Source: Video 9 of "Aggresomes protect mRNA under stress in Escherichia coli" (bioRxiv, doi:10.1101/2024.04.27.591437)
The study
The authors stress E. coli in ways that deplete ATP (arsenite, the toxin HokB, starvation) and study aggresomes, membraneless protein-rich droplets in the bacterial cytoplasm, and how mRNA behaves under these stresses, using live imaging, RNA sequencing and modelling.

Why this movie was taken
It is one of a set following single transcripts, chosen from the sequencing data, in live cells under arsenite (2 mM in the figure legends; the time-lapse methods say 20 mM). The transcript carries eight Pepper RNA aptamers at its 3' end, which fluoresce with the dye HBC530. Cyan is taken to be this RNA signal, as in the paper's figures; the strain also carries the aggresome marker HslU-mCherry, but no separate mCherry colour is evident in the frames supplied. The yellow dashed line is taken to be the cell outline. Videos 9-11 cover dps, gmhA and gppA; which one this is is not stated (dps if they follow the text order). One panel, one cell, 10 frames; no clock or scale bar, and the frame interval is not given for this file.

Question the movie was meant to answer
How is this transcript distributed inside the cell during arsenite treatment, and does that distribution change over time?

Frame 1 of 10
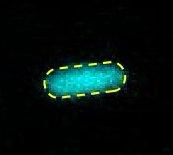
This single E. coli cell carries an mRNA tagged at its 3' end with eight Pepper aptamers, which switch on the fluorescence of HBC530, so the signal reports where the tagged RNA is. It cannot by itself separate intact transcripts from decay fragments that still hold the aptamers. In a growing bacterium, mRNA is made on the nucleoid, loaded with ribosomes, spread through the cytoplasm, and usually degraded within minutes by RNase E and partner nucleases. Arsenite attacks protein thiols and energy metabolism and so lowers ATP; under such depletion, proteins such as HslU condense into aggresomes. The experiment asks whether this transcript joins such droplets or stays dispersed.

At this point the transcript is dispersed: signal fills nearly the whole cytoplasm, with no compact focus at a pole or midcell that would suggest RNA gathered in a condensate. It is somewhat stronger through the central cell body and weaker toward the ends, especially one pole. The rod's greater thickness away from its rounded ends could explain much of this, though local RNA enrichment is possible. The tiny bright specks are close to the noise and are weak evidence for clusters. Without an aggresome signal, the frame cannot show whether droplets have already formed, nor how long arsenite has acted.

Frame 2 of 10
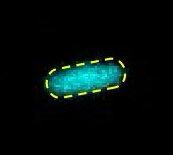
The transcript stays dispersed through the cytoplasm, and no condensate has formed over this interval. Signal still runs nearly from pole to pole and is highest along the central cell body, but it is slightly weaker: the centre holds almost its earlier level, while the sides and poles fade, so the cell as a whole dims by roughly a tenth. The specks do not keep their places relative to the cell, so they are not stable RNA clusters; noise, or RNA moving between frames, would explain them equally well. The rod has turned slightly, which says nothing about RNA relocation, and the slightly wider gap between the signal and the drawn outline along one side is too small to read as the cytoplasm shrinking.

A small loss of aptamer-bearing RNA would fit decay outpacing synthesis, since transcription consumes nucleotides and would slow as ATP falls. The RNA helicase that assists RNase E also uses ATP, so decay may slow too. Loss of signal mainly at the cell's margins could equally come from a change in focus or a darker background. With one step and an unknown frame interval, this dip cannot be turned into a transcript lifetime.

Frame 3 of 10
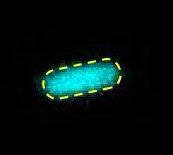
The cell now gives a brighter Pepper signal, by about a fifth, while the transcript stays dispersed, so any added RNA is spread through the cytoplasm and not packed into a droplet. The rise covers most of the cell body and more than makes up the last frame's dip, leaving the cell modestly brighter than at the start. It is strongest from midcell toward one end, where the brightest zone is broad and soft-edged. An RNA-rich condensate should instead look compact and stand out from its surroundings. The lopsidedness could reflect uneven RNA, or simply part of the rod lying in better focus.

If the rise reflects RNA, aptamer-bearing transcripts are now being made faster than they are destroyed, through stress-driven transcription or slower decay as ATP falls. The same brightening could come from more HBC530 inside the cell, for example if arsenite weakens energy-dependent dye efflux, or from a focus shift. One step cannot separate these, and a dip followed by a larger rise already suggests that the signal swings between images for reasons other than RNA turnover.

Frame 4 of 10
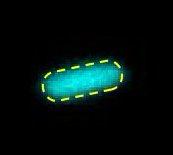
The transcript remains spread through the cytoplasm, and its signal smooths out without being lost. The brightest zone, between midcell and one end, dims by about a twentieth, while both poles and the haze around the cell grow brighter and the fine speckle softens, as expected if the rod has moved slightly out of focus. Cell and haze together give at least as much light as before, so the dimmer centre is not RNA decay. The last frame's gain has therefore not disappeared, but more RNA and more HBC530 in the cell remain equally possible causes. The haze is also not good evidence of RNA leaking from the cell, since the cytoplasm keeps a strong signal.

The same half of the cell is still slightly richer in signal, though by less, and a tilted rod could produce that. Blur could hide a small, faint cluster, but there is no sign of the bulk of this RNA gathering into a droplet.

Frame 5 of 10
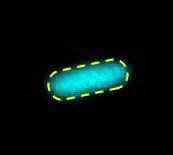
The transcript stays dispersed, and its signal draws back inside the cell outline. The haze around the rod recedes by about half while the broad band along the cell's long axis brightens only slightly, most around midcell and toward the end that had been weaker. The cytoplasm as a whole is no brighter than in the last frame, so this is not new RNA synthesis. Less haze and a marginally stronger core appearing together suggest that the rod came back nearer to focus. That supports reading the previous softening as blur and not decay: the aptamer-bearing RNA was probably there throughout.

The richest region now sits closer to the cell centre, which weakens the case for a lasting excess of RNA in one half. A central maximum tapering toward the poles and sides is what RNA filling a rounded rod would give, though some enrichment over the nucleoid cannot be excluded. With less haze, there is still no compact focus, so most of this RNA has not condensed.

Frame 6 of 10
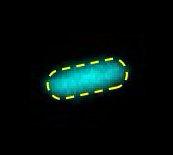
The transcript stays dispersed along the whole cell, and no droplet of it has formed. The Pepper signal dims by about a tenth over most of the rod, most clearly toward one end, while faint haze reappears beyond the opposite pole and along one side. That uneven haze largely reflects the signal sitting slightly closer to one pole within the drawn outline. Unlike the softening two frames ago, light lost from the cell is not regained in the haze, so blur alone does not explain this dip. Some decay, bleaching of the dye-aptamer complex, or a change in illumination or display could contribute.

The dip brings the cell back to about its brightness at the start, so frame 3's brightening should not be taken as lasting net RNA synthesis. Aptamer-bearing RNA clearly persists, but swings of this size would mask a slow gain or loss.

The richest region is still a broad, soft-edged band along the central axis, as expected for RNA filling the cytoplasm. If aggresomes are present, they have not drawn in most of this RNA; a small recruited fraction could still go unseen against the bright dispersed pool.

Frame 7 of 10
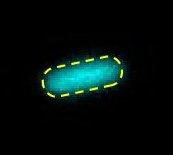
The transcript remains dispersed through the cytoplasm, and its signal retreats a little from both ends of the cell while the total hardly changes. The central axis holds its strength from midcell toward one end; the opposite end dims most, by a sixth or more within the outline, and the nearer pole dims slightly. Part of this contrast arises because the signal sits slightly differently within the drawn outline. The bright zone is elongated and fades gradually, unlike a compact condensate. The whole cell has shifted sideways with its outline, probably by passive drift, so this is not RNA moving inside it.

The weak poles also bear on translation. In rapidly growing E. coli, ribosomes carrying mRNA concentrate outside the nucleoid, including at the polar caps (PMC4488752). No such polar enrichment appears here. One possibility is that the transcript carries few ribosomes under arsenite and so mixes freely with the nucleoid region. However, a rounded rod filled evenly with signal and slightly blurred would give nearly the same profile, so the weak poles need no special cause. Blur could also hide modest exclusion, and no DNA or ribosome marker is available to test this.

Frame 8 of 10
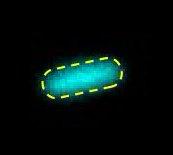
The transcript stays dispersed, with no sign of condensation, and the Pepper signal rises modestly, by less than a tenth. The richest part, which leaned from midcell toward one end in the last frame, now straddles midcell and reaches further into the opposite half as a broad, soft-edged band. That end-ward excess was therefore not a stable RNA store. A droplet should instead persist as a compact body that stands out from its surroundings, even if it drifted. The rise undoes much of the dip at frame 6, so that dip is unlikely to have been bleaching or irreversible RNA loss.

The shifting maximum could reflect RNA moving through the cytoplasm. Known mRNAs in growing E. coli can diffuse across much of a cell within seconds to minutes, but ATP depletion can make the cytoplasm less fluid for large particles. A small tilt of the rod, or noise, would look the same, so this movement is not a measure of RNA mobility. Both poles remain weaker than the cell body, so there is still no polar enrichment.

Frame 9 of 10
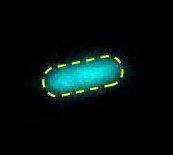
The transcript remains dispersed, and its richest zone now runs from midcell back toward the end it favoured in frame 7, while the opposite half dims slightly. A weaker patch persists in that half, but it is broad and merges with its surroundings, so it does not look like RNA held in a droplet. With overall strength little changed, this back-and-forth shows neither lasting transfer of RNA to one half nor net gain or loss. Small rocking of the rod is probably enough to cause it; the whole cell has also drifted slightly.

The smoothness of the signal is itself informative. A few slow transcripts should appear as separate spots, so the cell probably holds many tagged RNAs, or RNAs that move far enough during each exposure to blur together. Some of the even glow could instead be HBC530 fluorescing without Pepper, which only a cell lacking the aptamers could reveal.

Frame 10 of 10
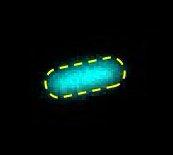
The cell ends the movie with its transcript still dispersed. Its Pepper signal brightens slightly along the central axis through midcell and into both halves, while both poles dim a little. Because the bright zone is broad and soft-edged, it does not look like RNA condensing into a droplet. Light from the whole cell and its haze barely rises, so the step mostly concentrates existing signal toward the centre, as slightly better focus could do. It is weak evidence for more tagged RNA or more HBC530, and there is no later frame to show whether it persists.

Across all ten frames, aptamer-bearing RNA persists without visibly gathering. A single compact focus holding a tenth of the signal should have stood out; one holding a few percent might not. If aggresomes formed here, they did not capture most of this RNA. Recruitment may be selective: aggresomes are reported to enrich longer mRNAs, which gain more favourable contacts with aggresome proteins (PMC13386906), although in stressed yeast mRNA condensation depends little on length (PMC12668231). If this is the short dps message, weak recruitment would fit the length rule, and staying in the cytoplasm might keep it available to ribosomes. Testing that needs the HslU signal, a long transcript for comparison, and a translation readout.

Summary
An E. coli cell makes mRNA on its nucleoid, and the RNA spreads through the cytoplasm until RNase E and partner nucleases degrade it. Arsenite lowers ATP, which is known to promote aggresome condensation and could slow both RNA synthesis and decay. Here, Pepper aptamers bound to HBC530 report RNA that still holds the tag, whether intact or partly degraded.

With no clock, times are frame numbers. In frame 1 the transcript already fills most of the cytoplasm, weaker toward the ends. The signal dips slightly in frame 2 and brightens by about a fifth in frame 3. In frame 4 it softens and spreads without losing total light, and in frame 5 the haze recedes. It dims by about a tenth in frame 6, stays low in frame 7 as both ends fade, and partly recovers in frame 8. In frames 7-9 the richest zone shifts around midcell, and in frame 10 the central axis brightens while the poles dim and total light barely changes. Focus probably explains frames 4 and 5; the cause of the larger swings is unknown. The cells in Videos 10 and 11 swing about as much, so these steps are not good evidence of RNA gain or loss. Tagged RNA persists throughout without forming a visible droplet.

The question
The movie answers this partly. The Pepper signal is dispersed through the cytoplasm in all ten frames, strongest along the cell body and weaker at the poles. That broad arrangement does not change: frames 1, 6 and 10 all lack a compact, lasting focus, and the richest zone in frames 7-9 moves without settling. Frame 10 looks more centrally concentrated than frame 1, but one final frame cannot establish a trend. Video 5 of the same paper shows what recruitment looks like: signal that fills the cell at first gathers into a compact polar focus while the rest of the cell empties. Nothing similar happens here. A focus holding a tenth of the signal should have been seen, but one of a few percent could be missed, and no HslU signal shows where aggresomes are, or whether any formed. Without arsenite timing, an untreated cell or the transcript's identity, the movie cannot show that arsenite caused or preserved this distribution.

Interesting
1. The poles stay weaker than the cell body, with no sign of the polar enrichment seen for ribosomes in rapidly growing E. coli (PMC4488752). The transcript may carry few ribosomes and so mix into the nucleoid region. Confidence is low, because an evenly filled, slightly blurred rod gives nearly the same profile. Test: add DNA and ribosome markers, and compare an untagged cytoplasmic fluorophore and untreated cells.

2. The signal persists despite swings of about a tenth to a fifth between frames. Slower decay, continued synthesis or stable aptamer fragments could each sustain it; in E. coli depleted of ATP by fluoride, some mRNAs are stabilized (PMC10100675). Confidence is high that signal persists, low for any cause. Test: block transcription with rifampicin, with and without arsenite, and measure tagged RNA by northern blot; include a cell without aptamers to measure HBC530 background.

3. The signal is smooth, without lasting spots. The cell may hold many transcripts, or RNAs that move during each exposure, so arsenite may not have frozen them in place. The authors report that even aggresome-forming transcripts still diffuse at 0.43-0.84 square micrometres per second after 30 minutes of arsenite, fast enough to cross a cell of a few micrometres in seconds. Confidence is moderate for the smoothness, low for this transcript's mobility. Test: count transcripts by single-molecule FISH, and measure mobility by photobleaching or fast tracking, with HBC530 exchange controlled.

